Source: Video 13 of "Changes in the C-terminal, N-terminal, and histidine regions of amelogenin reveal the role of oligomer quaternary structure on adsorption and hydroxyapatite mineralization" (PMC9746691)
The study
Amelogenin is a protein needed for tooth enamel formation. The authors remove chosen residues or regions from recombinant amelogenin and test how this affects its interaction with hydroxyapatite (HAP), the mineral of enamel, and mineral formation. It is a cell-free system.

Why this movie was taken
It belongs to a concentration series for the variant H8, which lacks eight histidines of the central region. In situ atomic force microscopy (AFM) images the (100) face of a single HAP crystal in protein solution (about 8 ppm, i.e. 7.8 µg/ml; 25 mM Tris buffer, pH 8.0, ambient temperature). There is no fluorescent marker; colour presumably encodes surface height, brighter being higher. Single panel. Time zero is protein injection; the printed clock runs from 0 to 133 min over 34 frames. Scale bar 200 nm. Protein and concentration come from the supplement's list, not from labels in the frames.

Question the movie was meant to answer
How does the crystal surface in contact with this protein solution change over time, and how much of it, if any, does protein cover?

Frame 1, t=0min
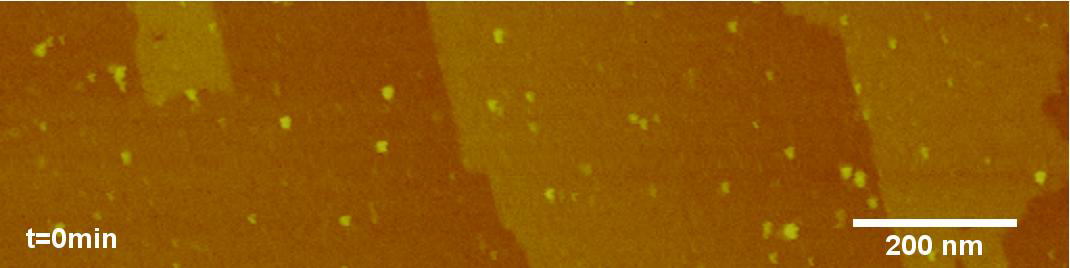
A hydroxyapatite crystal presents its (100) face to a dilute solution of H8, an amelogenin lacking eight central histidines. The face is built of flat terraces separated by steps, probably one or a few lattice layers high. Long, fairly straight step edges cross the field and ragged edges close some terraces off, so the step direction probably follows the lattice, with the long edges perhaps along the c-axis.

In other work, amelogenin self-assembles into oligomers and nanospheres and binds apatite largely through charged residues, including its hydrophilic C-terminus. At pH 8 most histidines are uncharged, so their removal may act more on folding or protein–protein contacts than on net charge. The movie tests whether H8, at about 8 ppm, attaches, spreads or clusters on the mineral, and whether the steps move.

At injection the surface is almost bare. Scattered raised particles, roughly 10–20 nm wide (the AFM tip broadens them), occupy perhaps one or two per cent of it. They sit on upper and lower terraces alike, with a few at step edges, so no site is clearly preferred. They may be the first H8 oligomers, captured as the scan began, or pre-existing mineral particles; one frame cannot decide.

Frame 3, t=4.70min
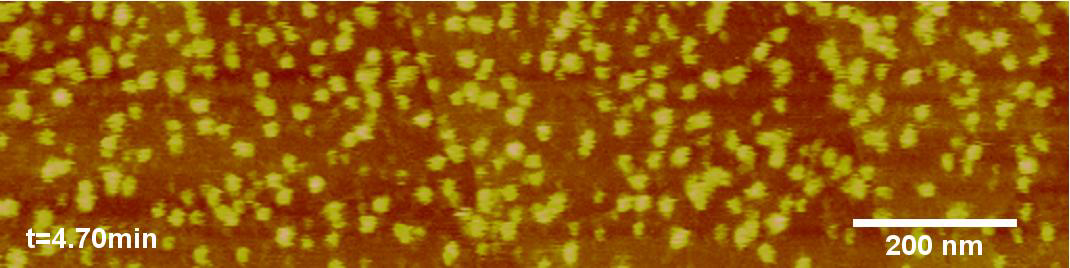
H8 is now adsorbing quickly onto the hydroxyapatite face as separate particles, taking coverage from one or two per cent to between a quarter and a third, an upper estimate because the tip broadens each particle. Attachment was already under way by 2 min: bound particles had nearly tripled and covered perhaps 8–10% of the face. Their density then rose steadily along the slow-scan direction, so many probably landed while that scan was being drawn, rather than preferring one part of the crystal. By 4.7 min hundreds are spread evenly. The gentler start probably reflects mixing and diffusion of protein to the crystal.

Many of the first particles stay in place through 2 min, so at least those bind firmly. Most particles are now about 20 nm wide, and some touch in small clusters. They may be oligomers arriving preassembled, or smaller units that grow on the mineral; some early particles do enlarge, though a protein-coated tip would also widen them.

Both terrace levels fill alike. A denser band lies along the upper side of one long step, but not of the other, so no general preference for steps is shown. The step edges still visible have not obviously moved, which argues for protein adsorption rather than mineral growth.

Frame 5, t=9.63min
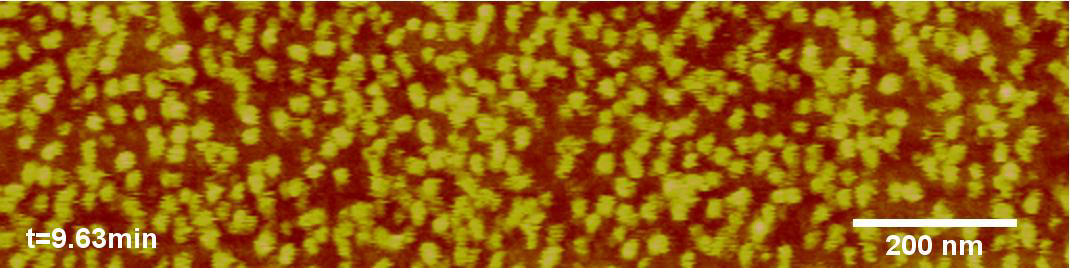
H8 keeps adsorbing mainly by filling bare mineral, and its layer now covers just under half of the face, up from about 30% at 4.7 min and 40% at 7 min. Arrival is already slowing: the last 2.5 min added only about half as much coverage as the 2.4 min before. Fewer free sites would do this, as would protein being drawn out of the solution.

Bound particles largely hold their places: recognisable individuals and groups keep their arrangement while the whole field shifts together by about 25 nm, which is stage drift rather than diffusion. This supports the firm binding suggested earlier. Most particles stay near 20 nm wide with no obvious second tier, so coverage rises mainly by adding units of similar size, favouring preassembled oligomers over continued growth on the crystal.

Newcomers settle in gaps and beside neighbours, joining particles into short chains and patches. Crowding alone could do this, although protein–protein contacts may help. Particles remain denser along the upper side of one long step, but not along the other, so a general preference for steps is not established. The layer now obscures much of the steps, making their movement hard to judge by eye.

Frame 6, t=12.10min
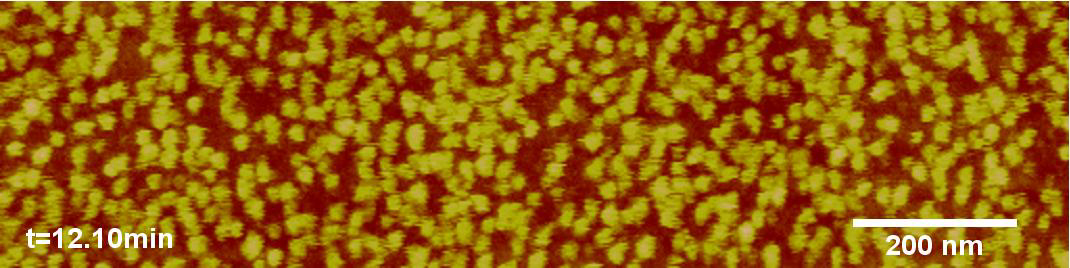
H8 adsorption continues to slow gradually: coverage edges up from just under half to a little over half, a gain slightly smaller than in the previous interval and well below that between 4.7 and 7 min. Diffusion and mixing should no longer be limiting, so the likely cause is that fewer gaps are wide enough for another particle of about 20 nm. Protein depletion or repulsion from bound neighbours could also contribute.

The bound layer barely rearranges. In one patch, nearly every particle can be matched after a drift of roughly 14 nm, including a lone particle, a paired group and a U-shaped chain, and none is clearly lost. That strengthens the case for firm binding, although exchange between scans by look-alike particles cannot be excluded.

A few neighbours now touch, but their outlines also vary with scan noise, so fusion is not established. The open mineral beside the lone particle stays almost bare, with only a faint spot at one edge, so filling is uneven. No second tier is evident.

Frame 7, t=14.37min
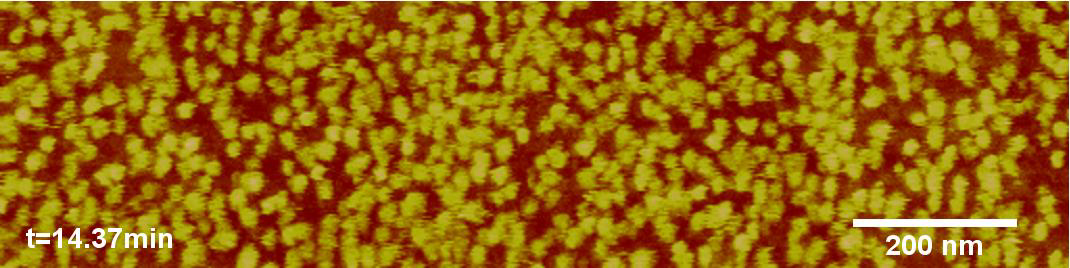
H8 is still adding to the hydroxyapatite face, but slowly: coverage edges toward 60%, a gain close to the uncertainty of the estimate, so the slowing persists. Change is now local. In the crowded part of the layer, a distinct particle occupies a spot between neighbours that previously gave only a faint, streaky signal, and another nearby faint spot is now clearer. Such signals probably mark loosely held protein that has become firmly seated, or gaps newly filled from solution; small units growing in place would look similar.

Most surrounding particles, including a close pair and several isolated ones, keep their arrangement after about 10 nm of drift, so the layer still fills around firmly bound units. One or two small particles cannot be matched confidently, leaving limited exchange possible.

Bare patches remain on both terrace levels, some wide enough for another particle. Lack of space is therefore an incomplete explanation for the slowing; depletion, repulsion or uneven binding sites may contribute.

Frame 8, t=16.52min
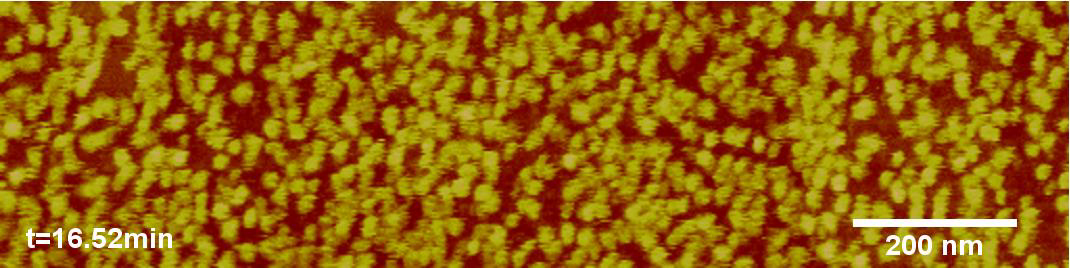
H8 adsorption has nearly levelled off: coverage stays near 60%, with any net gain too small to separate from scan noise. Most of the layer remains firmly bound. After about 20 nm of shared drift, a lone particle, its bright neighbour and a stack of large particles keep their arrangement.

Small local changes continue. A new particle, smaller than its neighbours, appears on mineral that was bare, and weak material beside a large particle now stands out more clearly. These probably reflect late arrivals or loosely held protein settling, although the small object may be a lesser oligomer. Another faint particle stays small and weak, so loose protein does not always mature quickly.

One touching pair no longer matches its earlier outline even after drift correction. Limited shifting or exchange is possible, as is tip disturbance.

A gap some 30–40 nm wide remains empty, again suggesting that space alone does not set the slowdown.

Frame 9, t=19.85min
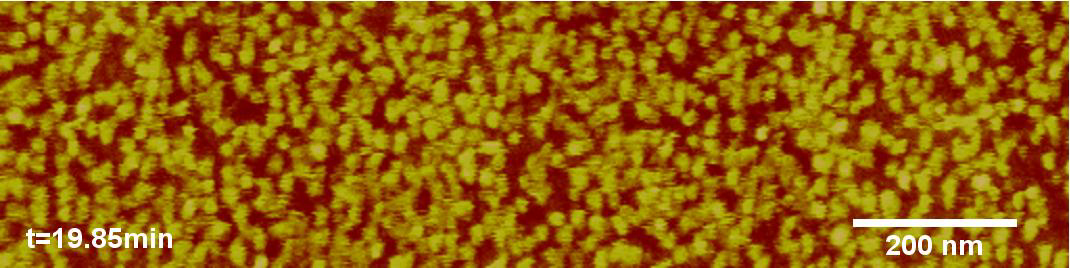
H8 is still filling the face, slowly: coverage is around 60%, within the uncertainty of the previous value, but more separate particles can be distinguished and slightly less mineral lies open. Most changes are substitutions or adjustments within an otherwise firmly held layer. After roughly 12 nm of shared drift, a lone particle, its nearest neighbour and a larger particle below them keep their arrangement.

Beside this group, weak, streaky material has become a distinct particle, and a small particle nearby now looks larger. Both fit loosely held H8 becoming seated or gaining protein, although a late arrival is equally possible. Another faint spot between them remains weak, so this conversion is uneven.

A curved pair has separated: one part now lies against a neighbouring large particle. This may be a short shift across the mineral, exchange, or displacement by the tip.

Two gaps more than 25 nm wide persist, so slow filling still cannot be explained by space alone. No second tier has clearly formed.

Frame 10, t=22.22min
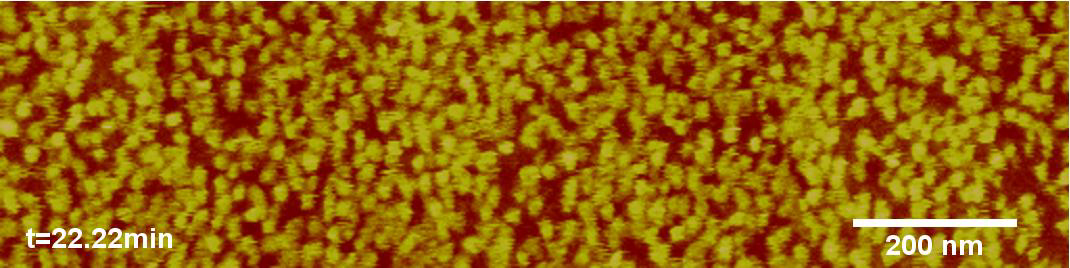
H8 is still adding slowly to the hydroxyapatite face: coverage is in the low 60s per cent, a few points above its value at 16.5 min, and the mineral wide open enough to take a small particle has shrunk by about a fifth since then. After about 16 nm of shared drift, most bound particles keep their arrangement, including a lone particle and the group bordering a large bare patch, so firm attachment still dominates.

Local adjustment continues. Weak, streaky material among neighbours has become a distinct particle, and two ragged particles now have cleaner outlines. Loosely held H8 may be seating more firmly, although late arrival or a quieter scan would look similar. An oblique, elongated particle now appears as a compact particle with a smaller one beside it. It may always have been two touching units, with a short shift or tip contact opening the gap.

The large bare patch, roughly 40 nm across, and another nearby stay open. Bound H8 is not spreading into them, so depletion, repulsion or locally unfavourable mineral remain possible reasons.

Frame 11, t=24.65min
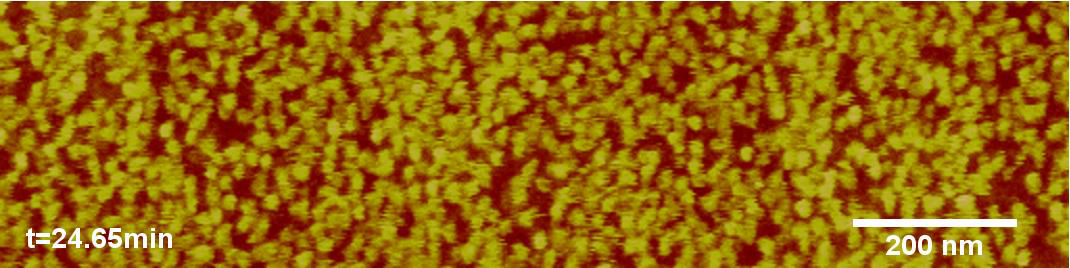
H8 is still adding slowly to its layer, with coverage in the low to mid 60s per cent. The last step alone is within the uncertainty, but together with the earlier ones it makes a real gain of several points since 16.5 min. The clearest event is partial filling of an open patch roughly 30 by 40 nm: a small, distinct particle now sits on its formerly bare upper part. Long-empty mineral can therefore hold H8 at least briefly, though one scan cannot show whether this particle will stay. Slow supply from a depleted solution, repulsion from neighbours or locally weak binding remain possible reasons for the open space.

Beside it, a single particle has widened from about 16 to 30 nm. Another unit probably docked against it, although growth in place would look alike. A small particle below the gap now lies about 10 nm from its expected position, through a short shift or exchange, or a push from the tip.

After about 15 nm of shared drift, most neighbours keep their arrangement, and a second gap stays open. The layer still fills around firmly bound units, without a clear second tier.

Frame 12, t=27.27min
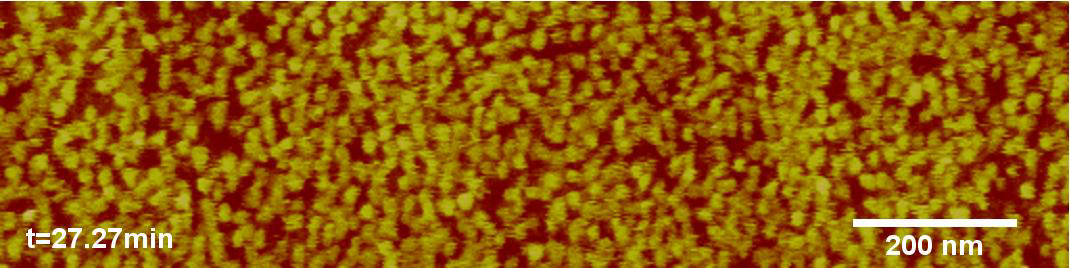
H8 adds no resolvable coverage over this interval, with values still in the low to mid 60s per cent. After about 16 nm of shared drift, a lone particle and most of its neighbours keep their arrangement, again indicating firm attachment.

The local changes now run both ways. The small particle that had just settled on the long-bare patch has not lasted: only weak, streaky signal now marks its place. Its binding was therefore brief or loose, so that patch may bind H8 poorly, although the tip could have displaced it. A weak spot beside another bare area has also largely disappeared. Elsewhere, streaky material between crowded particles has resolved into more distinct units. Some H8 may thus be loosely held and able to detach or exchange, making seating from faint to distinct less one-way than earlier notes implied. A change in scan quality could mimic part of this.

Two bare patches, roughly 25 and 40 nm across, remain open. The bound particles around them do not visibly spread inward, and no clear second tier forms, so slow supply, repulsion or locally weak binding remains plausible.

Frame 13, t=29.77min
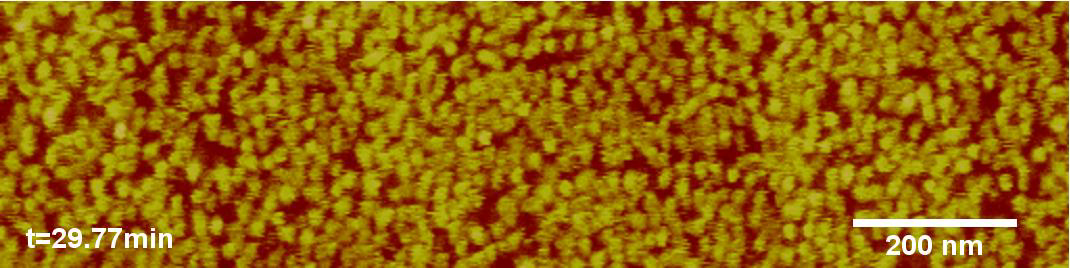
H8 is still filling the face slowly, and the small steps now add up: coverage is in the mid 60s per cent, about seven points above 16.5 min, distinguishable particles are about a quarter more numerous, and open mineral that could take a small particle has fallen from about 27% to 16% of the face. Individual units keep being gained and lost meanwhile. After about 16 nm of shared drift, most neighbours can be matched, so firm attachment still dominates.

A new particle about 20 nm wide now sits on formerly bare mineral at the margin of the large open patch, most likely a late arrival. This suggests that such patches can bind H8, only slowly. Nearby, a clear particle has faded to weak, streaky material, which adds to the evidence for detachment, exchange or tip disturbance.

Heights also vary both ways: one ordinary particle now stands out as the tallest locally, while a formerly tall one looks ordinary. H8 may briefly dock on bound H8, or a particle may reorient, but scan variation could do the same. Isolated tall particles therefore do not show a second tier. The rest of the large patch and a smaller gap stay open.

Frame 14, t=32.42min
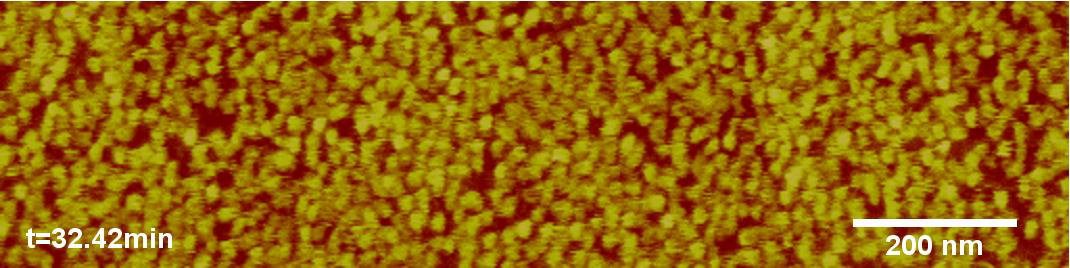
H8 keeps filling the face slowly, with coverage in the mid 60s per cent and the open mineral still shrinking, while exchange-like changes continue within a mostly fixed layer. Drift was larger this time, about 40 nm, yet the tall particle, its large neighbour and the particles bordering several gaps keep their arrangement, so firm attachment still explains most of the layer.

Local changes again run both ways. A broad, fused-looking unit now appears as two separate particles, suggesting that it was a touching pair, and streaky material nearby has become a compact particle. Meanwhile, a distinct particle has faded to streaks, and two small gaps have joined as the weak material between them disappeared. Loosely held H8 may be seating and detaching, although tip contact could do both.

The locally tallest particle is still tall, so its height is less likely to be one-scan noise; a particle beside the large patch now also stands higher. These remain isolated cases, not a second tier, and the large patch stays open.

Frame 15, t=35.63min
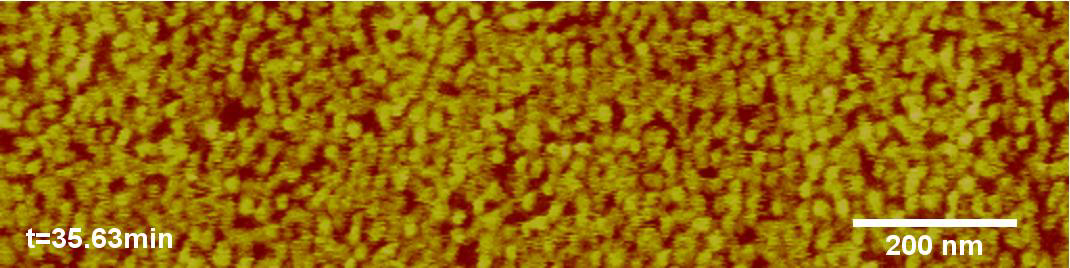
H8 is still slowly closing open mineral: coverage is in the mid to high 60s per cent, and the space able to take another small particle is now less than half of what it was at 16.5 min. The last gain alone is within the uncertainty, especially as this scan is streakier. After about 29 nm of shared drift, a ring-like group, the particles bordering a nearby gap and one tall particle keep their arrangement, so firm attachment still dominates.

Most local changes are refinements of shape. A rod-like unit now appears as two pieces end to end, and a curved chain as two separate particles. Both probably consist of touching oligomers that can shift or loosen slightly, although tip contact could open the same gaps. A weak particle in the neighbouring gap remains only faint streaks, so it has not seated firmly.

Two formerly ordinary spots in this crowded area now stand higher, joining the tall particle. Extra H8 may be docking on bound H8, but uneven height levelling could contribute. The tall units remain scattered, without forming a second layer, and the large bare patch elsewhere stays open.

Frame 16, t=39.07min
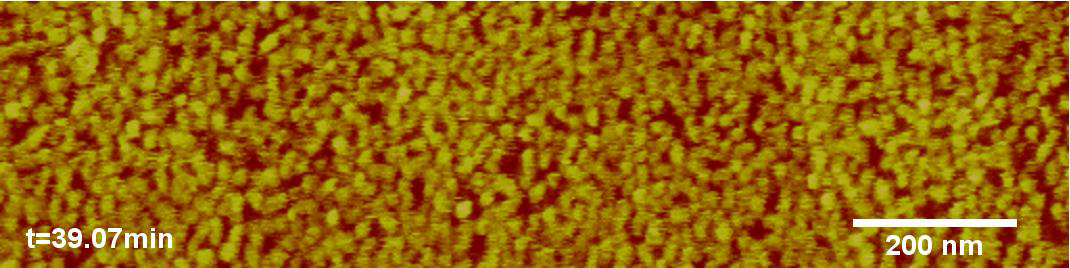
H8 is still filling its layer slowly from the edges of gaps: coverage stays in the mid to high 60s per cent, with net gain still within the uncertainty. After about 15 nm of shared drift, a tall particle, a column of units and the particles bordering one of the largest bare patches keep their arrangement, so most H8 remains firmly bound.

Around this patch, the local changes mainly favour attachment. Weak, low material on one side now contains distinct particles, and a small, faint unit has appeared at the margin, narrowing the opening. A streaky site at another gap has also become a compact particle. Late arrival or seating of loosely held H8 would explain these changes, although this area was streakier in the previous scan, so clearer imaging could account for some.

One small particle below the patch has instead lost its clear outline among its neighbours. The patch's centre and nearby gaps stay open, without a second layer.

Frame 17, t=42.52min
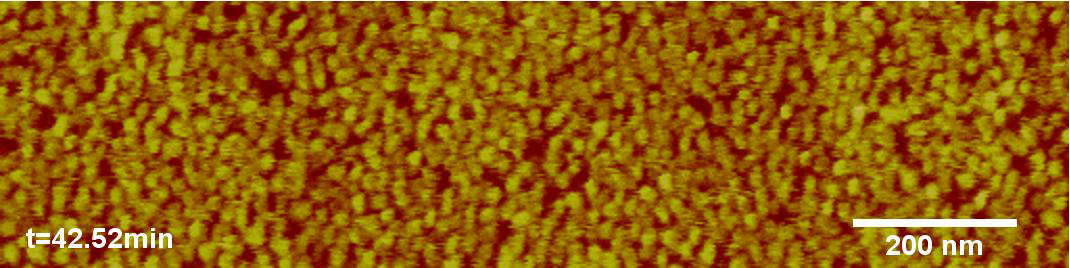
H8 holds its layer on the hydroxyapatite face: coverage stays in the mid to high 60s per cent, with no gain separable from scan noise. Drift was larger this time, about 38 nm, yet a broad, elongated unit, a pair of particles and the gaps around them keep their arrangement, so firm attachment still explains most of the layer.

Local changes are small. Weak, streaky material beside one gap now contains a compact particle, dividing the low area into separate pockets, and a nearby gap has narrowed to a slit. Both fit loosely held H8 seating or late arrival, although a cleaner scan would also sharpen the pockets. A new tall spot stands over material that looked ordinary before, probably H8 docking on bound H8 or a reoriented particle; alone, it does not make a second tier.

The elongated bare patch below stays open, at roughly 20 by 45 nm. Because it is narrow, particle size and crowding may help keep it empty, alongside slow supply or repulsion.

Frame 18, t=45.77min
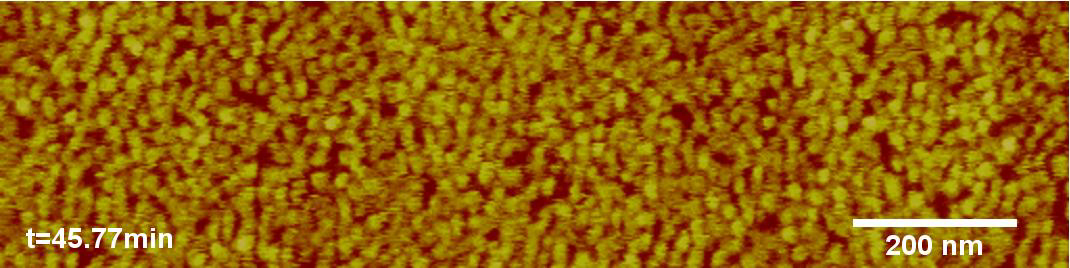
H8 stays near its plateau on the hydroxyapatite face, with coverage in the mid to high 60s per cent and no net gain separable from scan noise. After about 24 nm of shared drift, a particle lying between two gaps, a tall unit nearby and the elongated bare patch keep their arrangement, so most H8 remains firmly bound.

Local changes mainly favour attachment. Streaky material in the crowded part of the layer has become a distinct particle, and a small hole beside a tall unit has partly closed. An ordinary particle now looks broader, and a tall spot has appeared where material was weaker, both consistent with H8 docking beside or on bound units, or with reorientation. In contrast, a two-part unit has lost its lower lobe and now looks compact, through detachment, a short shift or tip contact.

The elongated patch stays open, and the scattered tall units do not form a second tier.

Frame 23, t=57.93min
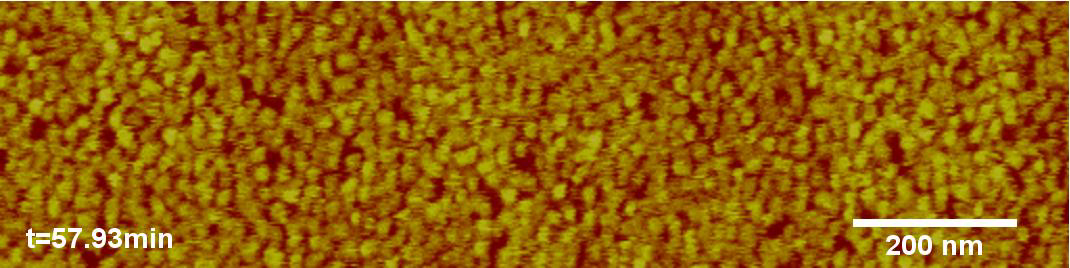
H8 keeps closing openings in an otherwise firmly bound layer, but very slowly: over another 12 min apparent coverage does not rise (roughly 60–73%, depending on the height taken as the particle edge), yet deep gaps wider than about 20 nm become scarcer, and slightly more particles can be distinguished. The elongated bare patch and its bordering particles stay recognisable, so the layer is not reorganising wholesale.

Near this patch, a gap about 40 nm long has shrunk to a compact hole about 20 nm across as faint material filled one arm. That arm stayed filled in later scans, so H8 probably seated there from solution or from a loosely held state. A gap below stayed open for most of the interval and is now a narrow slit, though its last narrowing rests on a single scan.

The tall unit between these gaps dropped to ordinary height within about 2.5 min and did not recover. Extra H8 docked on top may have left, or the particle reoriented, possibly through tip contact. If docking explains the height, protein on protein is held more weakly than protein on mineral, consistent with the continued absence of a second tier.

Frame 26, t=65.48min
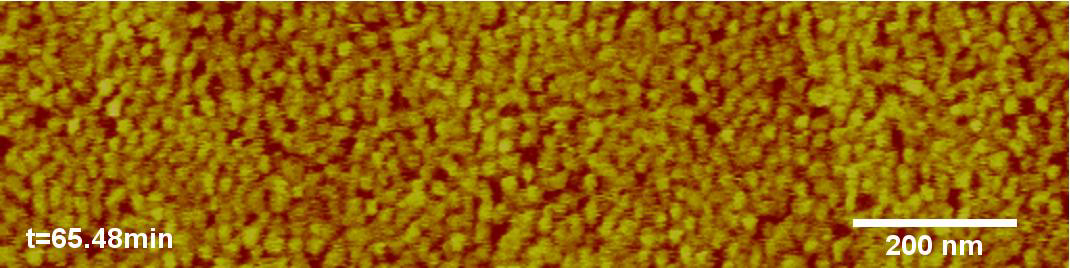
H8 stays near its plateau on the hydroxyapatite face, with coverage still around 70% and no net gain separable from scan noise. Bound units still come and go or shift around the gaps, so the plateau may partly reflect gains balanced by small losses.

The clearest change is an opening. A slit roughly 10 nm wide below the elongated bare patch widens to about 15 by 25 nm within 2.5 min and stays open through later scans. A bordering particle probably detached or shifted a few nanometres, with or without help from the tip. The other slit, which had seemed to be closing, is again an open hole nearly 20 nm across, so its narrowing at 57.9 min was not lasting.

The elongated patch briefly joins a pocket below it, then separates again and looks narrower; one scan cannot show whether H8 has seated there. The compact hole nearby persists, most of the layer remains recognisable, and there is still no second tier.

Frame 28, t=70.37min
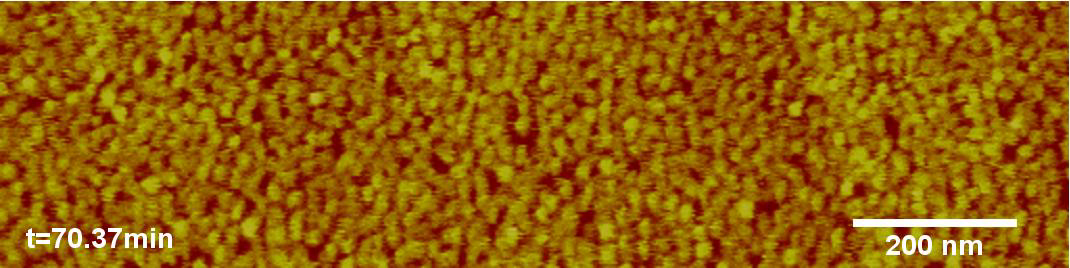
H8 still holds its coverage near 70%, with any net gain lost in scan noise, while particles continue to settle or shift around existing gaps. After about 17 nm of shared drift, the particle below one open hole and the chain of gaps nearby can be matched, so most of the layer remains firmly bound.

The clearest change is at that hole. It first extended upward, with only streaky signal along its upper part, and within the next 2.5 min a bright particle sat there, leaving a U-shaped strip of bare mineral around it. A late arrival, a neighbour shifting by some 10–20 nm or loosely held H8 becoming seated would all fit, and the tip may have helped. One scan cannot show whether it will stay.

Nearby, weak material has resolved into a distinct particle and a small gap that persists, so local tightening can open mineral as well as cover it. Another gap narrowed and reopened, so it shows no lasting gain. No second tier is evident.

